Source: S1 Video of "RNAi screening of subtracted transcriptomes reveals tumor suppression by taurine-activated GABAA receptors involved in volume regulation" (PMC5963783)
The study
The authors use RNA interference screening in mouse embryonic fibroblasts (MEFs) to look for genes that restrain proliferation when cells have no surface to attach to, and they also examine how these cells regulate their volume.

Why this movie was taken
It records how attached cells respond to a drop in external osmolarity. The cells are DKO MEFs, which lack the G1/S checkpoint proteins pRb and p107, plated on poly-D-lysine-coated glass. They were loaded for 30 min with calcein-AM, a green fluorescent dye that labels the cytosol. In a continuously perfused chamber (5 ml/min), cells first kept in isosmotic artificial cerebrospinal fluid were switched to a solution with 40% lower osmolarity. Single panel, time-lapse fluorescence. The methods give one image every 25 s; the file has 35 frames, but no clock is printed and the frame at which the solution was switched is not stated. No scale bar is given.

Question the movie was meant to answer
Do the shape of the cells and the distribution of the cytosolic dye change under hyposmotic shock, and if so, how, where and when?

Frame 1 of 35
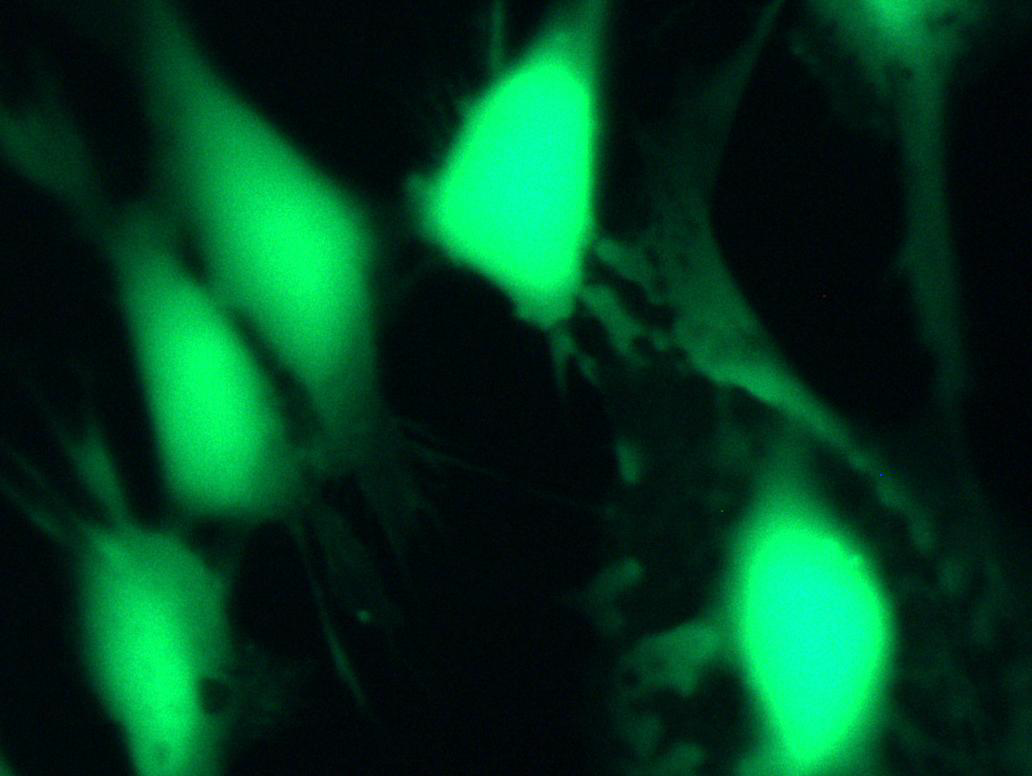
These fibroblasts are alive with intact membranes: their esterases have cleaved calcein-AM into a charged dye that stays trapped in the cytosol. In widefield-like views such as this, signal follows cytosol depth as well as dye concentration, so the tall bodies around the nuclei glow strongly while the thin lamellae and fine processes are faint. Two bodies are much brighter than the rest, yet their signal is still graded rather than clipped, so a fall in either would be measurable. A body that swells only in height could keep the same signal, because greater depth offsets dilution.

Each cell's volume reflects a balance between water crossing the membrane and the ions and organic solutes held inside. A 40% drop in external osmolarity should draw water in within seconds to minutes. Cells generally accommodate this by unfolding spare membrane and straining the actin cortex, then often shed K⁺, Cl⁻ and organic osmolytes to shrink back. Adhesion to poly-D-lysine limits where a cell can expand, and membrane may lift from the cortex as blebs.

The cells are now spread and anchored, with spindle or polygonal bodies, tapering extensions, ragged lamellae and thin fibres that are probably retraction fibres or filopodia. The small lobes at some edges could be ruffles or protrusions. No large rounded blebs are evident, consistent with the isosmotic baseline, although one frame cannot establish when the solution changes.

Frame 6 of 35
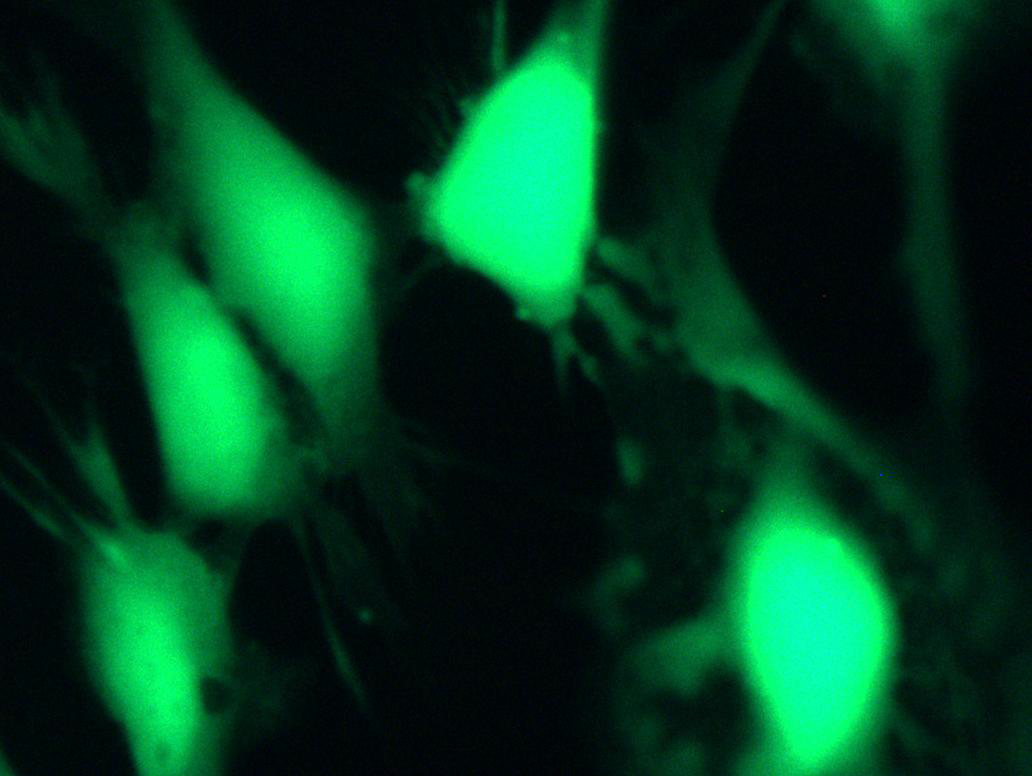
The cell bodies hold their volume and anchorage over these roughly two minutes. Their outlines barely move and the calcein in the unsaturated ones neither fades nor redistributes clearly, so there is no sign yet of substantial water entry. The hyposmotic solution has either not reached them, or the early influx is being taken up as added height, which this view would largely miss.

The periphery looks different. From about frame 4, the brightest upper cell shows small rounded knobs more distinctly on its side and lower margin, while the neighbouring thin cell's lamella loses its ragged, granular texture. The knobs could be ruffles or tiny blebs where membrane is weakly held by cortex, and the smoothing could mean slight filling of the lamella. However, fibres beside the bright cell sharpen while the lower-right lamellae blur, so a gradual focus shift probably explains much of this. Knobs that keep growing would favour blebbing.

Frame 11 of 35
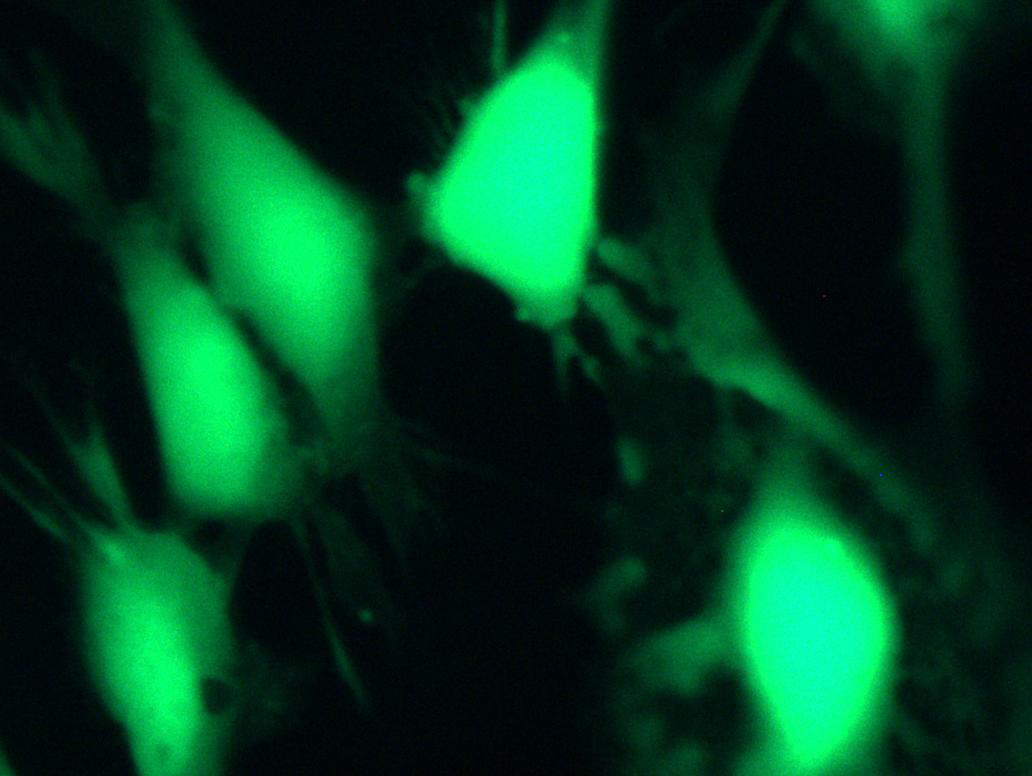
The fibroblasts remain in steady state for a further two minutes or so. Their bodies keep the same outlines and anchorage, and calcein in them stays within about 3% of its starting level. The membranes are still retaining dye, with no sign of rupture or large-scale leakage.

The knobs on the brightest upper cell persist without clearly enlarging, merging or retracting. In other cells, blebs typically inflate within tens of seconds and are pulled back over a minute or two as an actomyosin cortex reforms beneath them [PMC4632591]. Such static knobs are therefore more likely small pre-existing protrusions, which weakens the blebbing idea in my last note. The neighbouring thin cell regains the tenth of its signal that it lost when its lamella smoothed, so that change was probably due to focus. Its upper process ends slightly above its starting level, by about 15%, and the lobes between the two cells by less; cytosol may be starting to gather there, but the gain is too small to call.

Most simply, the cells are probably still in isosmotic solution, although modest swelling in height could escape this view. This makes a useful baseline for judging later changes.

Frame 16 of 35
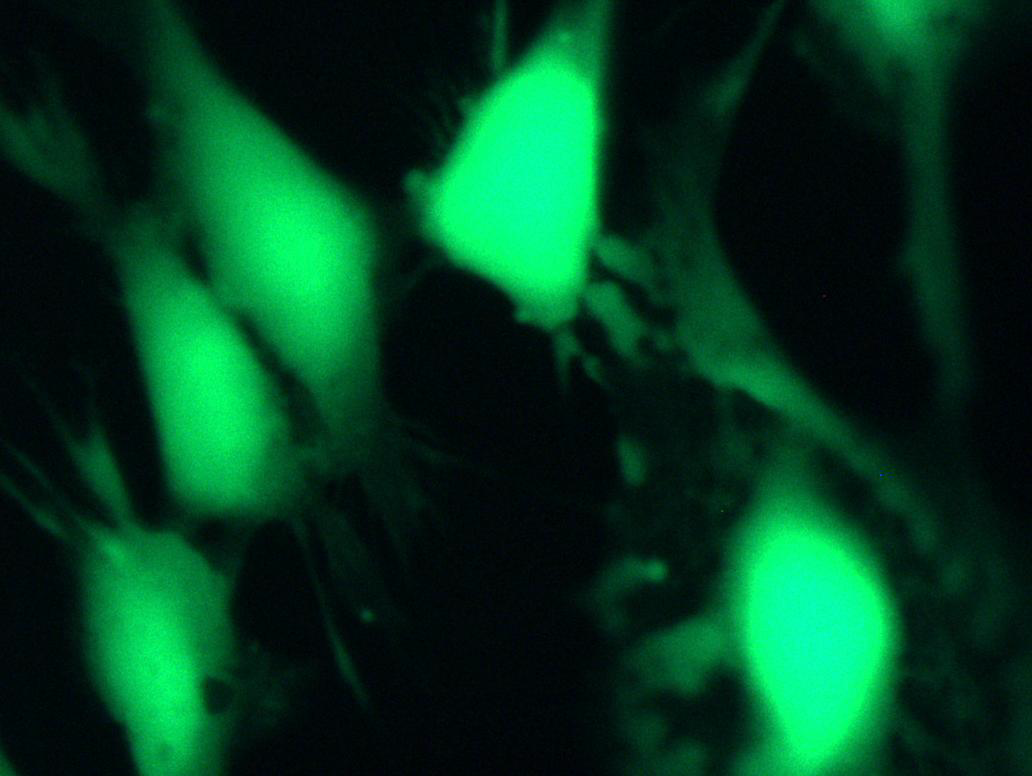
Thin processes are beginning to fill with cytosol while the cell bodies keep their outlines and anchorage. The thin cell's upper process carries a patch whose calcein signal climbs steadily, by nearly half over these two minutes, and the lobes between it and the brightest upper cell gain about a tenth. Dye-bearing cytosol is probably collecting there ahead of any rounded bleb.

A second site appears in the lamellar region beside the bright lower-right cell, where a thin, lobed protrusion gains a small, rounded, dye-filled tip that is distinct only in the current frame, so it formed within roughly 25 s. That speed and shape suit a nascent bleb, in which cytosol pushes membrane away from a weakly attached cortex. Thin protrusions have much membrane for little volume, so early water entry could plausibly show there first. A ruffle folding upward would also concentrate signal this way, and fibroblasts ruffle in isosmotic medium too.

Until frame 14 the bodies stay level. Over frames 15-16 all of them lose about 4-6% of their signal together, while the slender process near the upper right does not. Dilution or sideways flow of cytosol could cause this, but so small and synchronous a step could also be lamp or focus drift. The knobs on the brightest cell stay static, and the solution switch still cannot be dated.

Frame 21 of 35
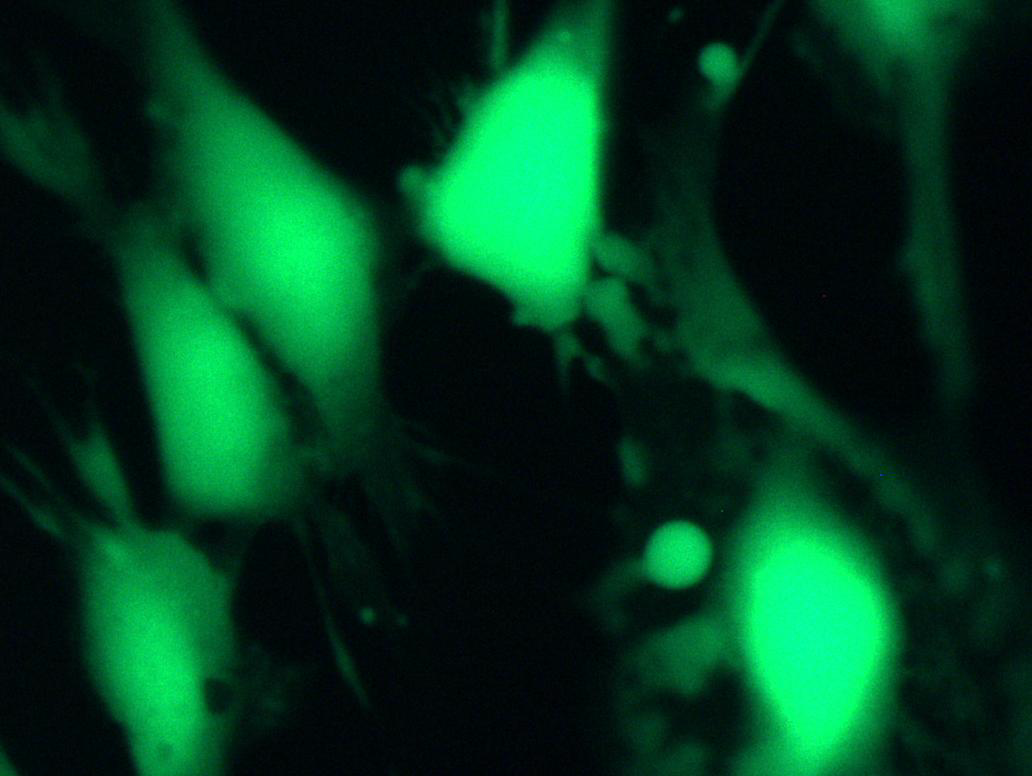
The fibroblasts are now swelling locally at their thin edges: the bud by the bright lower-right cell has become a bleb, which rules out my ruffle alternative. Over about two minutes it inflates into a smooth, calcein-filled sphere still joined to its lobe by a narrow neck. Its diameter roughly doubles from frame 17 to frame 21, a seven- to eightfold volume gain if spherical. Cytosol is probably flowing in under pressure beneath membrane detached from the cortex. Unlike typical isosmotic blebs, it has not begun to retract, suggesting sustained water entry or slow cortex reassembly.

At the second site, the filling patch on the thin cell's upper process elongates and then rounds into a sphere by frame 21. The lobes between that cell and the bright upper cell also look fuller, and tiny spots appear near other processes. This spread favours hyposmotic solution having arrived, probably by about frame 16.

The bodies keep their outlines but dim. From frame 14 to frame 21 they lose between about 7% (the upper left-hand cell) and 17% (the lower-right cell), while the margins of the bright upper cell and the slender process near the upper right brighten. A uniform lamp change would not produce that pattern, so cytosol is probably being diluted and pushed from the tall bodies toward the edges, though focus may add to it.

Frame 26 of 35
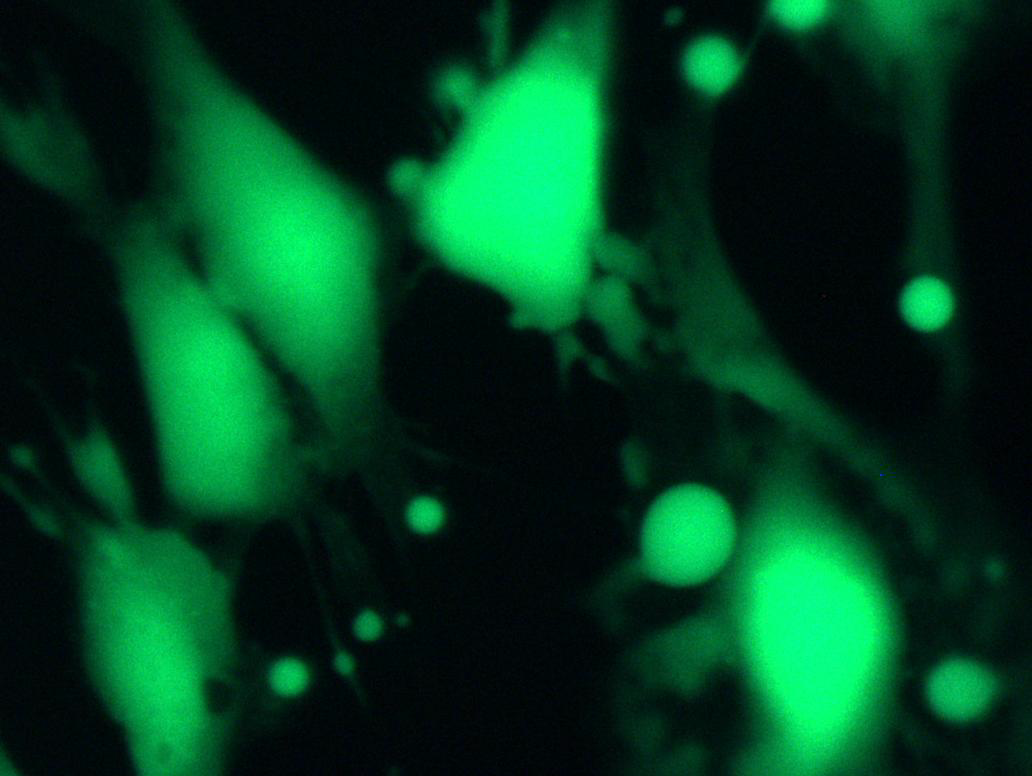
The hyposmotic response has become general: fibroblasts across the field now push cytosol into blebs along their thin processes and lamellae. Smooth, calcein-filled spheres arise at several new sites from about frames 23-24, including midway along a slender process, beside the body of the upper-right cell, to the right of the bright lower-right cell, and among the fibres below the left-hand cells. The one on the slender process grows from a dot to a large sphere within about 50 s while the process itself loses about a fifth of its signal, so its cytosol is probably draining into the bleb.

The first bleb keeps inflating. Its diameter rises roughly 1.5-fold, or threefold in volume, without dimming, so dye-bearing cytosol probably enters along with water. None of the blebs clearly retracts, suggesting that cortex reassembly is not overcoming pressure. The bleb right of the lower-right cell moves steadily toward that cell as it grows, trailing a pointed base.

Onsets are staggered by minutes under a shared solution, probably reflecting local differences in membrane-cortex attachment. The thick bodies still keep their outlines, perhaps because stronger cortex restrains them or because swelling is vertical. The lower-right body has dimmed most, to about three-quarters of its early level, while its bleb grew, which fits cytosol passing from body to bleb along with dilution.

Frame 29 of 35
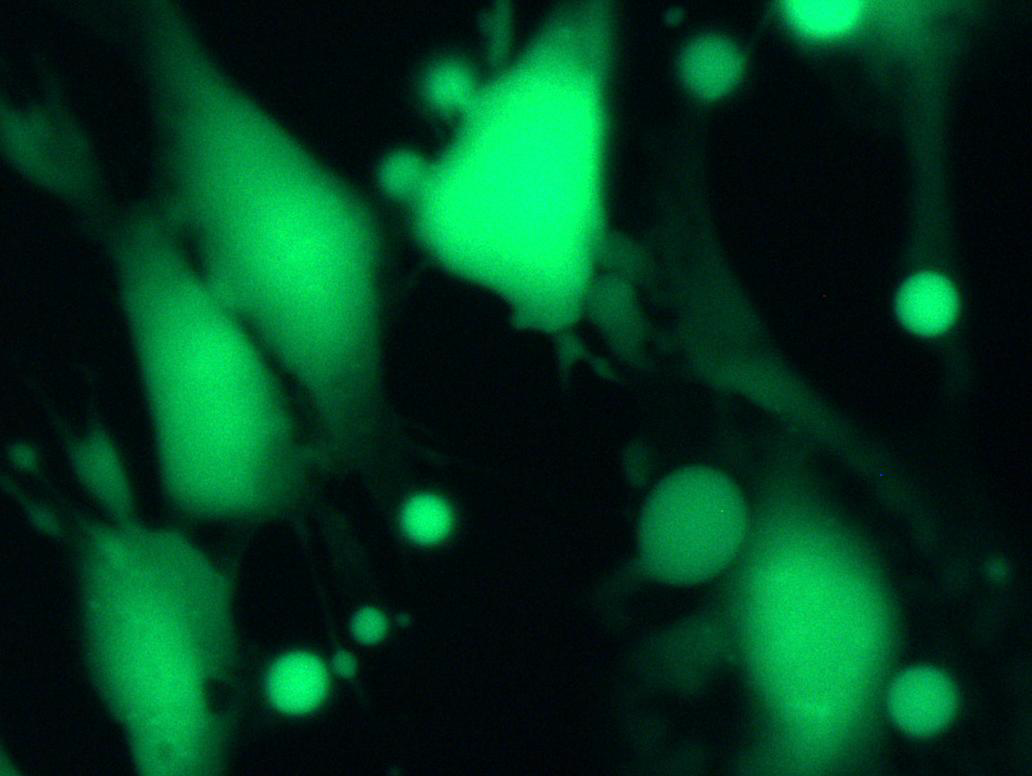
Two fibroblasts are now losing cytosolic calcein while others keep swelling with theirs intact, so the response is diverging from cell to cell. The lower-right body, which had been dimming by only a few percent per frame, falls by more than a third over frames 28-29, and its large bleb dims in step while gaining roughly 1.5-fold in volume. Dilution may contribute, but the body's outline expands too little to account for the drop, so dye is probably leaking through a permeabilized membrane. Continued bleb growth argues against collapse and would fit small pores that still admit salt and water.

The thin cell fades too, together with its upper bleb and the lobes between it and the bright upper cell; that shared timing suggests those lobes belong to the thin cell.

The left-hand bodies change by only a few percent, and blebs on the slender process and below the left cells enlarge and brighten, which argues against bleaching or lamp drift. The bleb beside the upper-right body also enlarges and stays very bright. The bleb right of the dimming body jumps against it within one frame, rounds up as its pointed base disappears, stops growing and does not share the fade. It has probably torn free of its base, or is connected to a different cell.

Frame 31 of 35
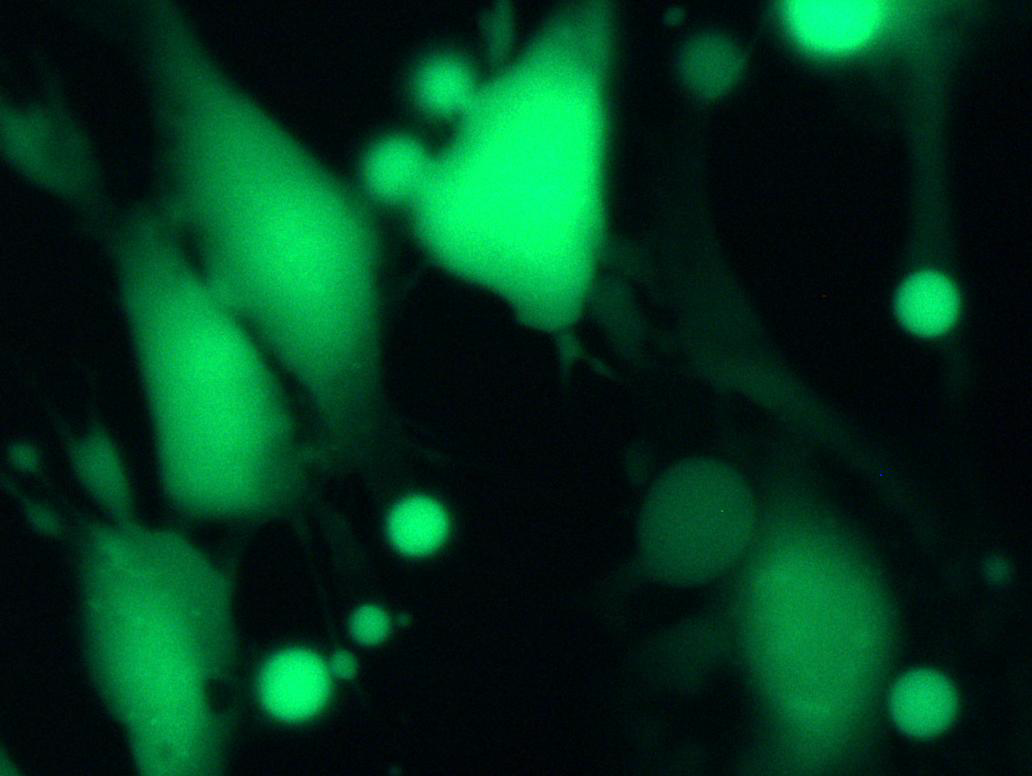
The two failing fibroblasts keep losing calcein through membranes that are probably permeabilized, while their neighbours swell with the dye retained. The lower-right body and its large bleb fade together, steadily across both 25 s steps. The bleb loses nearly half its signal while gaining only about a quarter to 40% in volume, more than dilution can explain. The thin cell's upper bleb dims without visibly enlarging, which also points to leakage. Neither bleb collapses, so osmotic pressure from trapped macromolecules may still hold them open.

The bleb right of the dimming body keeps its signal without growing, which strengthens the case that it is sealed off or belongs to another cell.

The brightest upper cell stays intact but is yielding: its lower-left bleb roughly doubles in volume, and its knobbly lower margin smooths, probably as folded membrane is drawn out. Blebs below the left-hand cells gain about 1.5- to 1.8-fold, and the bleb beside the upper-right body also enlarges. The one on the slender process gains only about 30% and dims slightly, while its total dye hardly changes, so cytosol inflow has probably run out and what still enters is mostly water. Nothing clearly retracts, so volume recovery is not evident.

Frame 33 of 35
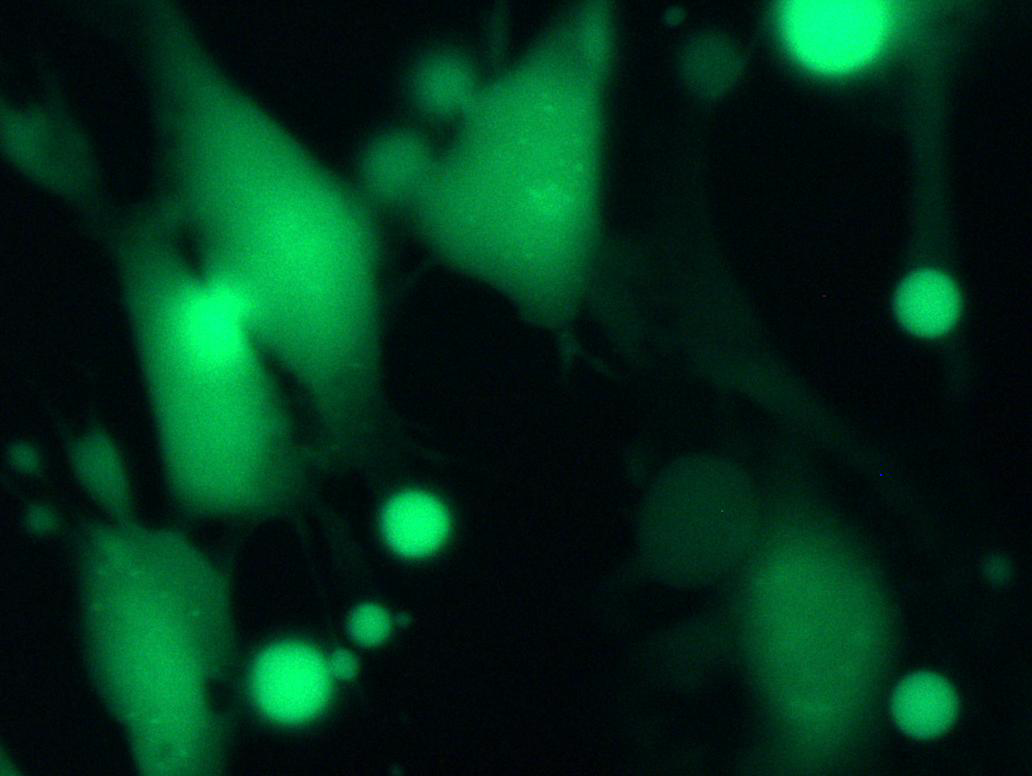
The brightest upper fibroblast has become the third cell to fail: its membrane probably gives way between frames 32 and 33, and calcein escapes. Its body loses over 40% of its signal in about 25 s. Its two left-hand blebs, still bright at frame 32, dim with it, showing that they share its cytosol and that the loss is abrupt. The outlines barely expand, so dilution cannot explain the drop. Small bright puncta now show through, probably dye held in organelles whose membranes remain intact. Again, neither body nor blebs collapse.

The left-hand pair still retains dye, but a bright, blurred dome appears where the two cells meet at frame 32 and enlarges by frame 33. It is probably a bleb rising from the upper surface and adding depth. The lower of the two bodies loses about an eighth of its signal over the same frames, as expected if its cytosol is being pushed into the dome.

Below the left cells, the larger blebs gain roughly another third to half in volume, and the giant bleb beside the upper-right cell body also swells without dimming. The slender-process bleb has plateaued, while the earlier leaky cells fade further. No volume recovery is visible.

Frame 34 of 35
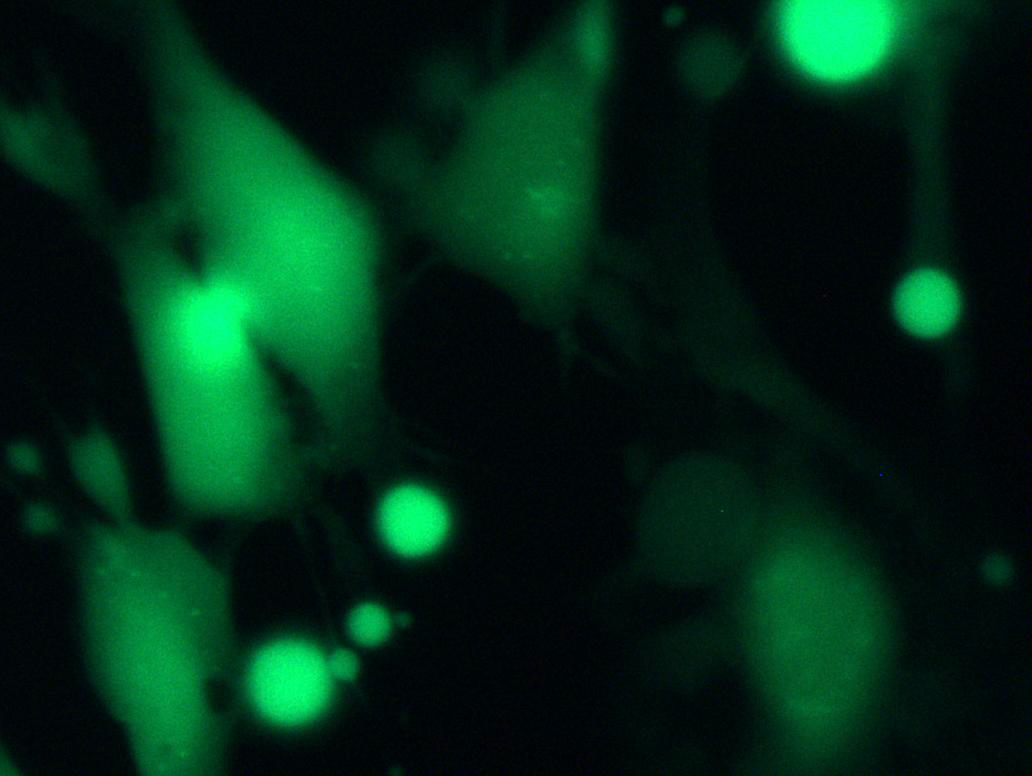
The third fibroblast keeps emptying through its failed membrane, and elsewhere a bleb is lost outright. The upper cell loses over 40% of its remaining calcein in 25 s while its outline holds. Its two left-hand blebs fade by nearly two-thirds, to faint ghosts, perhaps because small compartments with much membrane per volume drain faster, or because the leak lies near them. The bright patch and puncta that remain inside the body fit dye held in organelles, though some could be bound to cell components.

The bleb right of the earlier-failing lower-right body, still bright at frame 33, is gone without an outlined ghost, leaving at most a faint haze. It either burst completely or was carried away by the perfusion. Its earlier jump, its stable size and its retained dye make detachment plausible, but one interval cannot decide.

The left-hand pair retains dye, and the nearest bleb below it gains perhaps a quarter in volume. The giant bleb beside the upper-right cell body swells a little more, while the slender-process bleb stays at its plateau. Volume recovery is still not visible.

